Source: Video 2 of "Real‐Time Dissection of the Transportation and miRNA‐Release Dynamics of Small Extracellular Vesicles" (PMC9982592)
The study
The authors label small extracellular vesicles (under 200 nm) from human oral cancer cells with quantum dots and follow single vesicles in cultured human umbilical vein endothelial cells, to study how the vesicles behave in recipient cells.

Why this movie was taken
It is part of the work on how vesicles get into the cells. The endothelial cells express clathrin light chain β fused to EGFP (green, showing clathrin). Vesicle membranes were biotinylated through their donor cells and tagged with streptavidin quantum dots emitting at 705 nm (shown red). Where red and green overlap, the colour turns orange or yellow. No inhibitor is mentioned for this movie. It is a single-panel, highly magnified two-colour view from live imaging on a spinning-disk confocal microscope. The white circle appears to mark the vesicle to follow; the movie's legend does not explain it. No clock or scale bar is visible in the first and last frames, and the frame interval for this movie is not stated.

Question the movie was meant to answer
How do the vesicle signal and the clathrin signal relate to each other in position and brightness over time?

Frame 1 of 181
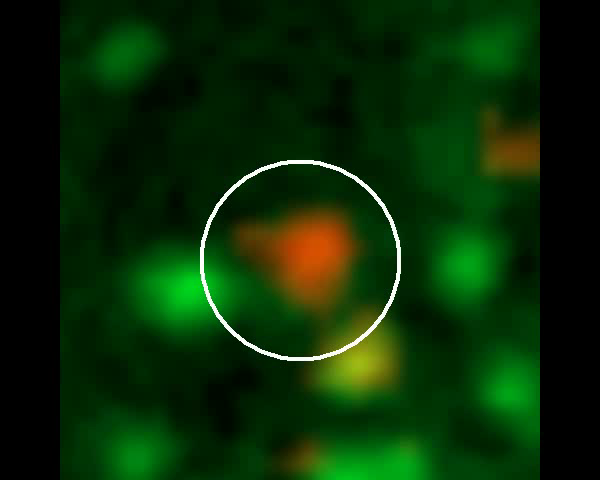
This endothelial cell takes up cargo partly through clathrin: in mammalian cells generally, adaptors gather receptors and recruit clathrin triskelia from the cytosol, the lattice bends the membrane into a pit, dynamin cuts the neck, and auxilin with Hsc70 strips the coat within seconds. A canonical pit typically takes about 30–60 s to form, flat plaques several minutes (PMC2731173). Clathrin light chain–EGFP therefore brightens as a coat assembles and dims when it disassembles or leaves the focal plane, while the quantum dots report the membrane of a tumour-cell vesicle. The experiment asks whether clathrin gathers at a vesicle and is then lost while the vesicle persists, as coated uptake predicts.

At the start, the circled vesicle carries a strong quantum-dot signal but no clathrin spot; the weak clathrin-channel signal over it is no more than spill-over from the quantum dots would give. The cell already has several separate clathrin assemblies nearby, probably pits, though endosomal or Golgi-derived coats also contain clathrin. One lies beside the vesicle without coinciding with it; another, at the circle's edge, overlaps quantum-dot signal, so a second vesicle may already be associated with clathrin. At this resolution, overlap means proximity, not proven enclosure. Probably the circled vesicle is bound but not yet coated, although a single frame cannot exclude that it is already internalised and uncoated.

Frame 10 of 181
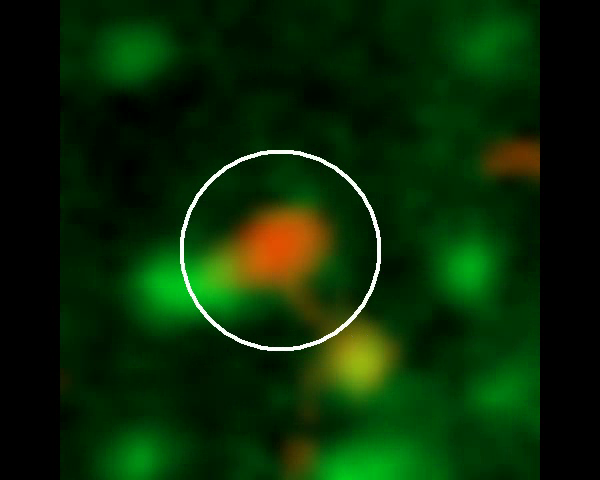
The circled vesicle is closing in on the clathrin assembly beside it, and no separate coat has clearly built up around it. The quantum-dot signal stays near its starting place at first, then shifts toward that assembly, mostly late in the interval, until their edges overlap. The surrounding clathrin structures hold position, so the vesicle is moving relative to the cell rather than drifting with it. The neighbouring assembly does not clearly brighten, so this looks like a vesicle approaching an existing clathrin structure rather than recruiting new clathrin.

Probably the vesicle, still bound to receptors, is diffusing along the membrane toward a pit. A short movement inside an endosome close to a clathrin-bearing compartment would look the same. Partial overlap of two blurred spots does not yet show capture.

The second vesicle at the circle's edge keeps its clathrin signal, which suggests a stable association. Farther off, one vesicle-free clathrin spot fades gradually, through coat disassembly or movement out of focus.

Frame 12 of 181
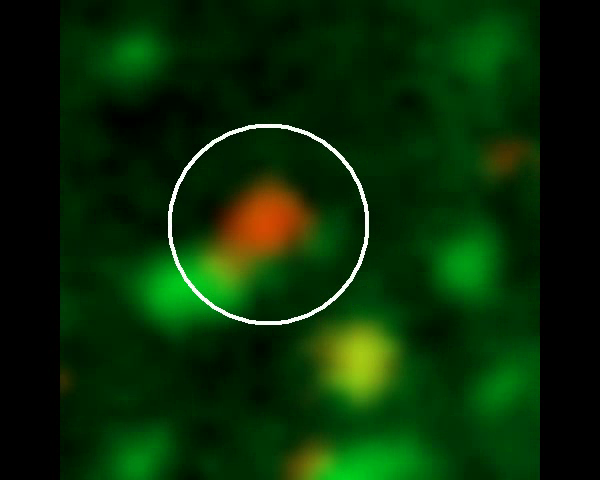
The circled vesicle stops closing in on the neighbouring clathrin assembly and instead slips sideways past it. Its centre stays about as far from the assembly as before, while a dimmer extension of quantum-dot signal still reaches the assembly's edge. This weakens the idea of a steady approach to a pit and fits a vesicle that is loosely held, or exploring nearby membrane, rather than captured. The extension could be a second, dimmer vesicle at the clathrin structure or part of a shared membrane compartment; two blurred spots cannot settle which.

The vesicle gathers no lasting coat of its own: its clathrin overlap rises briefly, then falls back, and a weak patch beside it stays near background. A faint quantum-dot strand linking it to the second vesicle disappears, perhaps a dim vesicle moving through, a short-lived tubule, or dots blinking off. The second vesicle stays with its clathrin, so the cell still holds the two in different states.

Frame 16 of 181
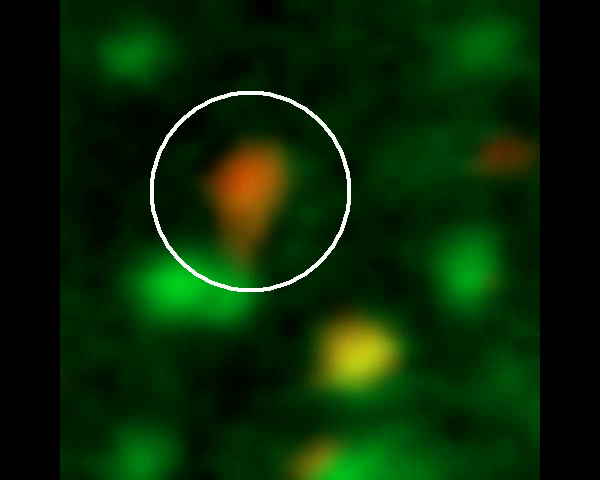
The circled vesicle is now moving away from the neighbouring clathrin assembly, so this encounter did not end in stable capture there. Its bright core retreats stepwise over the interval while the assembly stays put and keeps its clathrin, which means the pit, if it is one, neither followed the vesicle nor came apart.

A dimmer tail of quantum-dot signal still reaches back toward the assembly, nearly vanishing late on and then returning longer. A vesicle under 200 nm should blur to a round spot, so the tail probably comes from a second dim vesicle, a stretched membrane carrier, or movement during exposure. A tether to the assembly is possible but not shown.

As the vesicle leaves, a little clathrin signal builds up over its core, beyond what quantum-dot spill-over would give, although it is far weaker than the nearby assemblies. It could be a few triskelia beginning a coat of the vesicle's own, or a faint clathrin-bearing membrane that it carries or passes. The second vesicle remains with its clathrin, while a vesicle-free clathrin spot farther off fades, by uncoating or leaving focus.

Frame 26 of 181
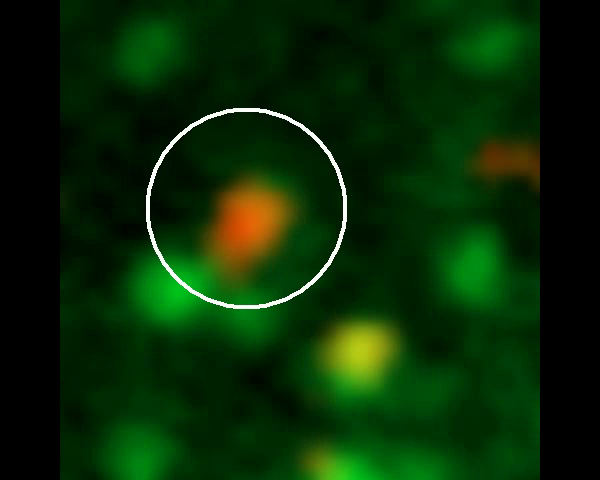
The circled vesicle reverses course and comes back toward the neighbouring clathrin assembly, so its earlier retreat was not a final departure. It lingers at a distance at first, then moves back in the second half of the interval until its lower edge again borders the assembly. Repeated approach and withdrawal fits a vesicle confined to a small patch, probably by receptors or the cortical actin mesh if it is still at the surface, or by cytoskeletal attachments if it is already in an endosome.

While it lingers away from the assembly, the vesicle carries a weak clathrin signal of its own, strongest in the middle of the interval and lower again at the end. At roughly a fifth of the neighbouring assembly's brightness it looks like a small or abortive coat rather than a pit that matures; a faint clathrin-bearing endosome at the same place is also possible.

The assembly itself changes: the shoulder on the side facing the second vesicle weakens late and is left as a dim, separate patch, while the main body persists. The assembly was therefore probably two unresolved clathrin structures, one now uncoating, moving apart or leaving focus. The vesicle is near that shoulder, but nothing shows that it caused the loss. The second vesicle keeps its clathrin.

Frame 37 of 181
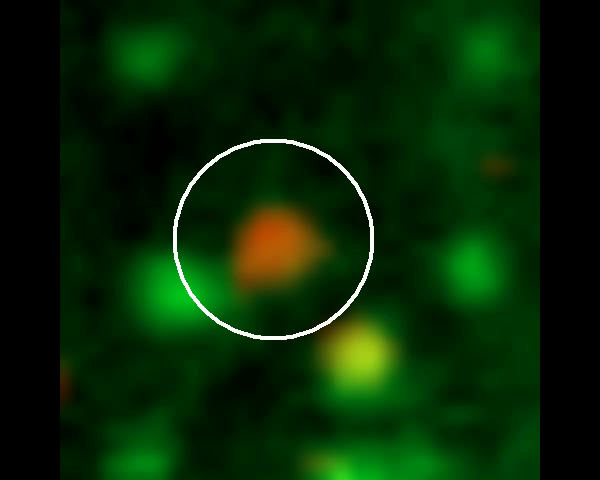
The circled vesicle still wanders without being captured. It first draws back slightly from the neighbouring clathrin assembly, lingers, then makes its clearest move at the end, sliding past the assembly toward the second vesicle. Its distance from the assembly ends about where it began, while the gap to the second vesicle narrows. This pause-and-step motion still fits loose confinement at the membrane, although short transport steps of an already internalised vesicle are equally possible.

The dim clathrin patch left from the assembly's shoulder fades into background before that last step. It was probably a small coat that disassembled or left focus, and with no vesicle centred on it, its loss says nothing about uptake of this one. The main assembly persists, so the vesicle's comings and goings do not visibly alter it.

Clathrin over the vesicle shows no sustained rise. The second vesicle keeps its clathrin, though its quantum-dot signal sits slightly off-centre, so the two may be adjacent rather than one enclosing the other.

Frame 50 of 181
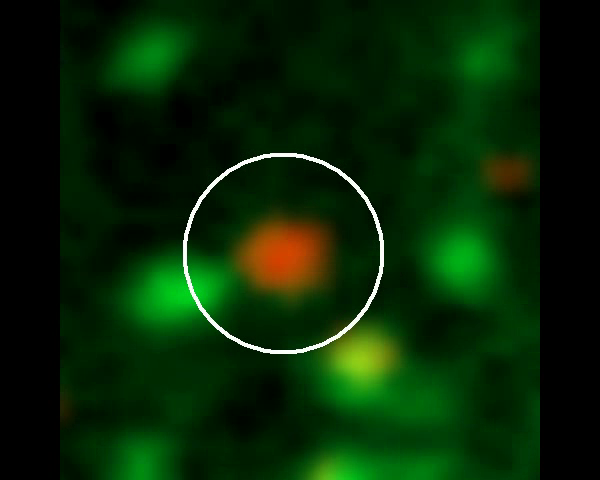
The circled vesicle touches the neighbouring clathrin assembly once more and again fails to stay. It drifts toward the assembly early, their edges overlap through the middle of the interval, and then it steps away, ending slightly closer to the second vesicle. The assembly's brightest clathrin leans toward the vesicle during contact and returns to the assembly's middle about when the vesicle leaves. That could be a brief local rearrangement of the lattice or two unresolved pits of changing brightness, but it is not a coat travelling with the vesicle. Clathrin over the vesicle's core flickers and ends low, so uptake through a new coat is still not seen.

The second vesicle's overlapping signal dims and shrinks, while clathrin spreads as a faint band on its far side. The cell probably has another coat or a clathrin-bearing endosome there, which supports adjacency rather than enclosure.

A distant clathrin-free vesicle dims and recovers repeatedly, probably from quantum-dot blinking or focus shifts, so brief brightness changes alone do not show vesicle loss.

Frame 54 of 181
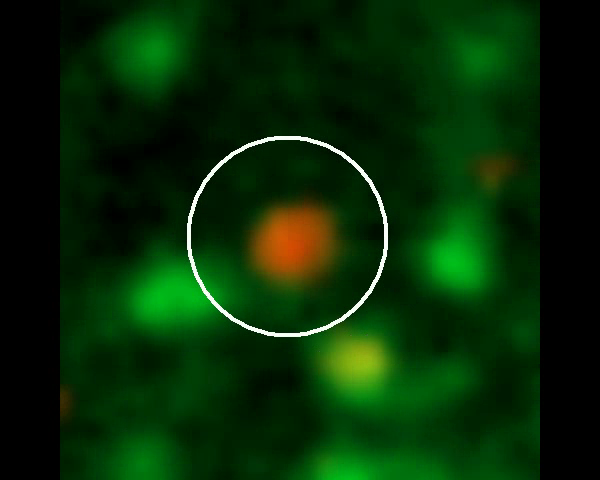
The circled vesicle backs away from the neighbouring clathrin assembly again, and this time the gap opens clearly. It shifts little at first, then takes its main step at the end, pulling away from the assembly and slightly from the second vesicle too. The assembly stays behind, and its brightest clathrin shifts at the end to the side away from the vesicle. With the bright point moving back and forth within it, the assembly probably holds two close pits or a lattice in turnover, and gives little support for a coat building toward this vesicle.

The quantum-dot signal is lobed and dimmer midway, then ends compact and round, as expected for one small particle; the lobes may have been motion, blinking or a dim neighbour. Faint clathrin at its edges comes and goes without becoming a coat.

The second vesicle now coincides more closely with its clathrin, so my preference for adjacency over enclosure was too strong; relative movement or focus could explain either view.

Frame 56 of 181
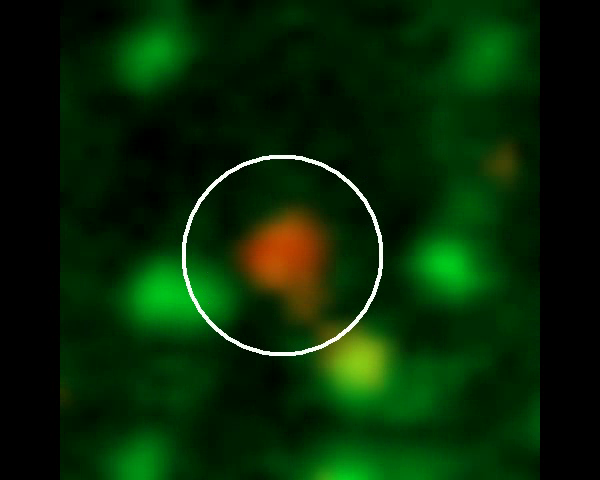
The circled vesicle stays uncoated, but quantum-dot signal now reaches from it toward the second vesicle. Its round profile becomes uneven first, then a dim tail appears in a single step, while the bright core shifts only slightly back toward the neighbouring clathrin assembly. The second vesicle grows a matching quantum-dot fringe on the facing side, leaving only a narrow, faint gap between them.

A similar strand came and went early in the movie, so a dim third vesicle that blinks or moves in and out of focus between the two is probably the simplest explanation. Movement during exposure could also smear the signal. A shared tubule is less likely, because vesicle membrane or released dots would have to spread into it.

No clathrin spot marks the tail, and the assembly stays in place. The second vesicle's clathrin also holds still while part of the quantum-dot signal extends beyond it, so that fringe at least is not enclosed by the coat.

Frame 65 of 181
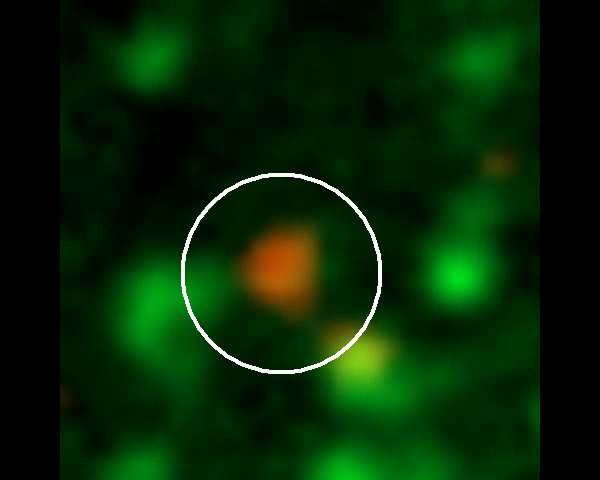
The neighbouring clathrin assembly is losing its compact form while the circled vesicle remains without a coat. Its clathrin dims and spreads over the first half of the interval, then ends as an elongated body with a faint shoulder facing the vesicle. Probably one of several unresolved coats is disassembling or moving apart, though defocus could contribute. A vesicle-free clathrin spot on the other side of the circled vesicle brightens meanwhile, so general bleaching does not explain the dimming.

The vesicle's tail shortens, then vanishes, leaving a compact particle; a small bulge and a fringe on the second vesicle reappear at the end. This on-off behaviour argues against a lasting tubule and fits a dim intermittent particle or motion blur. The vesicle moves back and forth, finishing with a step toward the second vesicle, so it still looks loosely confined.

Clathrin overlap at the vesicle only fluctuates. The second vesicle keeps its clathrin, which still extends beyond it on the far side.

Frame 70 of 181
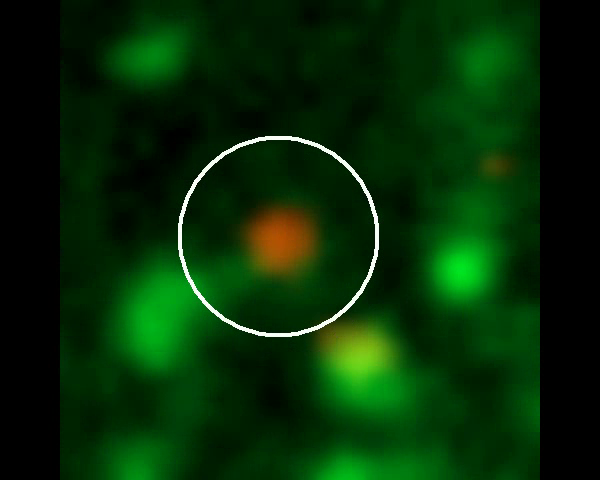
The circled vesicle pulls away from both the neighbouring clathrin assembly and the second vesicle, so the step that seemed to carry it toward the second vesicle did not hold. It lingers at first, then withdraws in two clear steps in the second half of the interval while the clathrin structures around it stay put. Stepwise movement past stationary coats still fits a vesicle loosely held at the membrane, or short moves of an uncoated endosome.

As the core leaves, its bulge facing the second vesicle shrinks to a small tail, then to a barely visible trace in the gap, and the core ends compact and round. A dim particle left behind would explain this better than a lasting tubule, though the trace is near background.

Clathrin over the vesicle's lower part looks stronger briefly, then drops again. The assembly's faint shoulder ends as a dim arm reaching toward the vesicle's lower edge, but it is too weak and off-centre to count as a coat. The second vesicle keeps its clathrin.

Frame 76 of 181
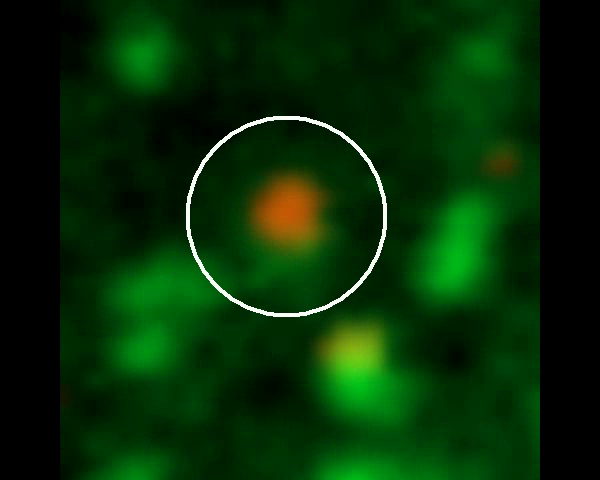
The neighbouring clathrin assembly now resolves into two bodies, which supports the earlier guess that it held more than one coat. It bends and dims first, then from about midway separates into an arm pointing toward the circled vesicle and a rounder patch behind. Two pits moving apart, or a larger lattice losing its middle, would both look like this.

The vesicle is not drawn in. It withdraws further over the first few frames, then holds roughly still. Its tail toward the second vesicle returns at once, shrinks irregularly and is gone at the end, again more like an intermittent dim particle or motion blur than a tubule. Clathrin overlap with the core dips, then recovers, and a faint haze ends below it; both are too weak to call a coat.

The second vesicle's quantum-dot signal now sits toward one end of its clathrin, favouring adjacency again. The vesicle-free coat on the other side stretches into a rod as its peak dims, probably a second, unresolved structure brightening beside it.

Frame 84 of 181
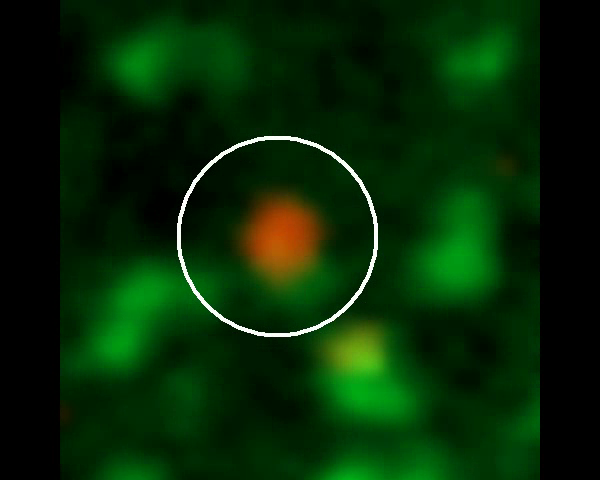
The circled vesicle returns toward the gap between the neighbouring clathrin assembly and the second vesicle, so its last withdrawal was again temporary. It covers nearly all the distance in the first few frames, then stays almost still. This move-then-pause pattern still fits loose confinement at the membrane or short moves of an uncoated endosome. No lasting tail forms even as the gap narrows, which further weakens the idea of a stable tubule.

Faint clathrin borders the vesicle's lower side and is a little clearer at the end, but it flickers and stays much weaker than nearby coats. It could be an early coat or cytosolic signal.

Farther off, a faint, drawn-out clathrin body appears beside a vesicle-free spot and settles against it as a second lobe. An arrival this sudden suggests a mobile carrier or endosome coming into focus rather than growth of the spot itself.

The assembly's two bodies rejoin into one oblique structure in the last frame, so their separation was not lasting, and one uneven lattice is as plausible as two close pits. The vesicle-free rod becomes bottom-heavy as its far end dims, perhaps from partial disassembly or defocus. The second vesicle still sits at one end of its clathrin.

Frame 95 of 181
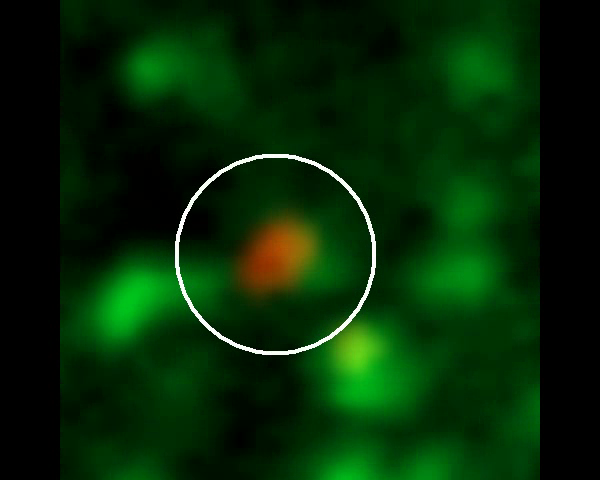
Clathrin now lies more persistently against one side of the circled vesicle, the best candidate yet for a coat of its own, though still a weak one. The faint patch below the vesicle continues along the flank away from the neighbouring assembly, so by the end overlap is strongest on that flank while the opposite end is almost clathrin-free. An early coat beside the vesicle could look like this, but so could a small unrelated structure; an enclosing coat should centre on the vesicle.

The quantum-dot signal changes from round to oblong from about midway, perhaps through motion, uneven blinking or a second unresolved particle. The vesicle edges toward the gap beside the second vesicle, with its clearest step at the end.

The assembly condenses into one brighter body, with its faint arm still present, so it is not disassembling as a whole. The vesicle-free rod separates into two dimmer spots, supporting two unresolved coats. The second vesicle keeps its clathrin, still offset.

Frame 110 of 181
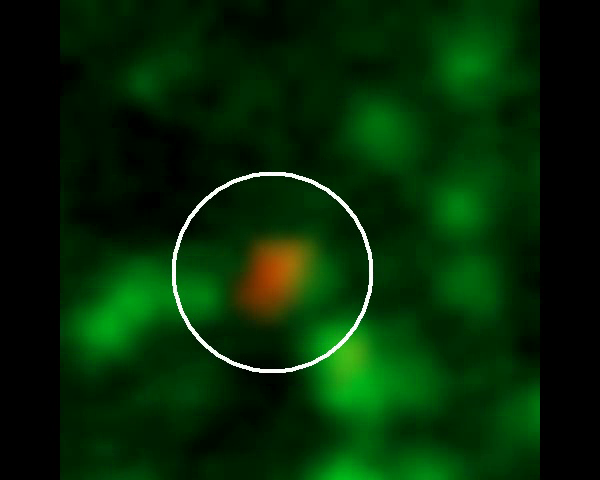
The circled vesicle now keeps a distinct clathrin spot of its own. The spot is brightest early in the interval and ends about as bright as the dimmer vesicle-free coats nearby, and it stays on the same flank as the vesicle drifts away slightly, returns, and steps back toward the gap. Keeping its offset through that movement suggests a physical link, such as a small pit engaging one side of the vesicle or a clathrin patch on an endosome that holds it. The spot lies at the vesicle's edge, so enclosure is not shown.

The cell also moves a clathrin-bearing body past the vesicle without picking it up. The lobe beside a distant vesicle-free spot separates and travels around the vesicle to its far side, quickest at the end, while the original spot fades. If this is one body throughout, it travels too far for an ordinary plasma-membrane pit, so it is probably a clathrin-bearing endosome or carrier, perhaps on microtubules. Not every clathrin spot here should therefore be read as a surface pit.

The neighbouring assembly lengthens and dims, and its arm ends as a separate spot near the vesicle. The second vesicle's quantum-dot signal dims late while clathrin flanks it more broadly; blinking, defocus or engulfment could each explain this.

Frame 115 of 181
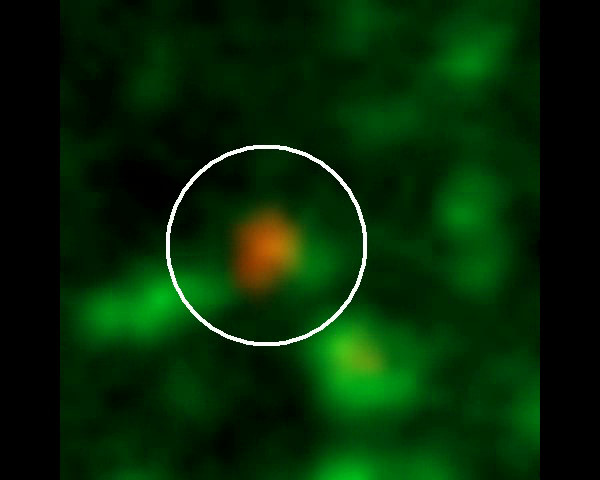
The circled vesicle pulls away from the second vesicle and leaves the gap again, and its clathrin spot goes with it. The vesicle barely moves at first, then takes clear steps midway and a smaller one at the end; the spot makes most of the same move and ends beside and slightly below the core, a little farther behind than before. Following with a lag fits a clathrin structure tethered to one side of the vesicle, such as an early pit, or two parts of one moving endosome. A stationary pit that the vesicle merely passes is less likely. Overlap with the core is still only partial, so the coat, if it is one, does not enclose the vesicle.

The neighbouring assembly's arm rejoins it at once, so that separation was temporary. The second vesicle's quantum-dot signal recovers and shifts within its clathrin, so its earlier dimming was probably blinking or defocus rather than loss.

Farther off, the vesicle-free clathrin body, probably the one that travelled around, fades almost to background over the first few frames, while other clathrin structures persist. Uncoating or movement out of focus would explain this; general bleaching would not.

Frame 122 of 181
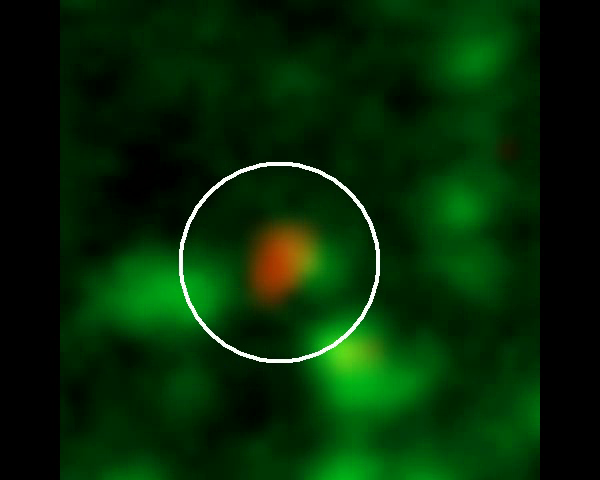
The circled vesicle comes back toward the gap beside the second vesicle, so its latest withdrawal was again temporary, and its clathrin spot makes the turn with it. The vesicle makes most of the return in the first few frames, then hovers with small shifts; the spot shadows those shifts on the same flank, lies slightly closer than before, and is clearest in the second half. Repeated shared movement makes chance brushing past a fixed structure unlikely. A small pit holding one edge of the vesicle, or a clathrin patch on a shared endosome, fits better. The core facing the neighbouring assembly remains clathrin-poor, so the clathrin is still one-sided.

The neighbouring assembly loses its two-lobed outline as its far end dims, leaving a broader body weighted toward the vesicle. One of two close coats probably disassembled or left focus; lattice remodelling could look the same. A gap to the vesicle remains, so this is not capture.

The second vesicle's quantum-dot signal flickers without a net change while its clathrin persists, so it is still associated with clathrin there.

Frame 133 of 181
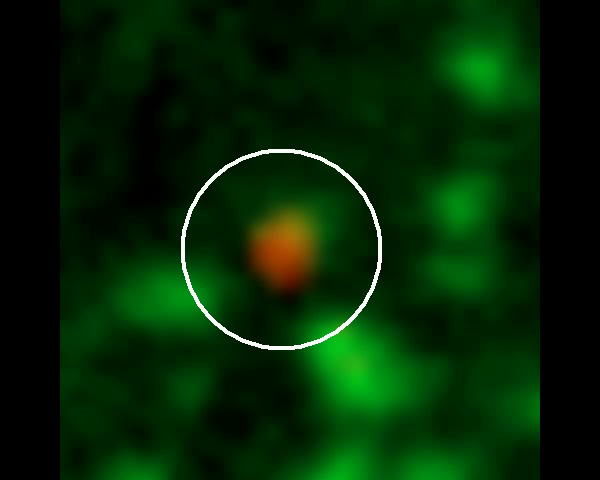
The circled vesicle and its clathrin spot draw closer together. The vesicle takes one small step away from the gap early on, then holds almost still, while the spot swings from its flank to the end farthest from the second vesicle. Overlap covers about half the vesicle shortly before the end, then weakens, and the opposite end stays clathrin-poor. The spot keeps its brightness as it shifts, at well over half that of the dimming neighbouring assembly. A small coat moving onto the vesicle would fit; so would a rotating endosome that carries the vesicle and a clathrin patch on different sides. In dengue virus entry, particles slow once they overlap a clathrin-coated pit (PMC2592694), and this vesicle's stillness is consistent with that, although enclosure is not shown.

The neighbouring assembly thins and dims, then partly condenses at the end, suggesting partial coat loss or a focus shift rather than complete disassembly.

The second vesicle's quantum-dot signal flickers and falls to a weak remnant while its clathrin stays bright. That is the reverse of uncoating around a persisting vesicle; blinking, defocus or departure could explain it.

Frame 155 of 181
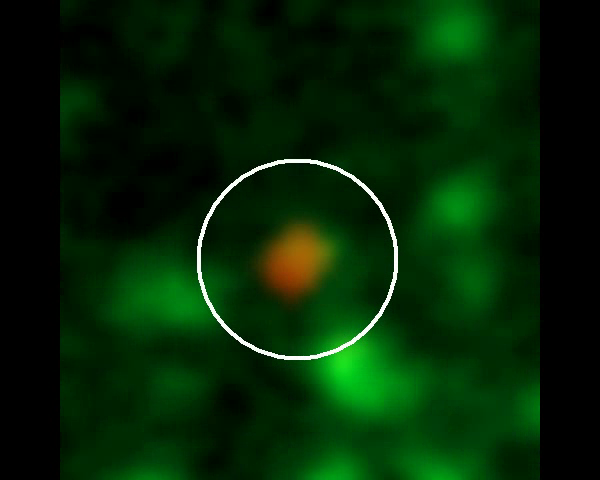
The circled vesicle has nearly stopped roaming, and its clathrin spot stays on it. The vesicle hovers for most of the interval, in a smaller area than at any earlier time, then steps toward the second vesicle's clathrin at the end; the spot follows that step on the same flank, away from the neighbouring assembly. The spot is clearest early, holds a steady brightness for most of the interval, and dims slightly at the end, while slightly more of it now overlaps the vesicle than before. Immobilisation with a persistent spot is what a vesicle held at a pit should show. A vesicle inside an endosome that bears a clathrin patch would look the same, and the spot is still centred toward the vesicle's edge, so enclosure is not shown.

The second vesicle's quantum-dot signal partly returns, fades almost to nothing, and flickers back faintly at the end. It has therefore probably not left; blinking, bleaching or a focus shift fits better. Its clathrin persists, ending brightest on the side facing the circled vesicle. The neighbouring assembly only changes shape and brightness, with no capture.

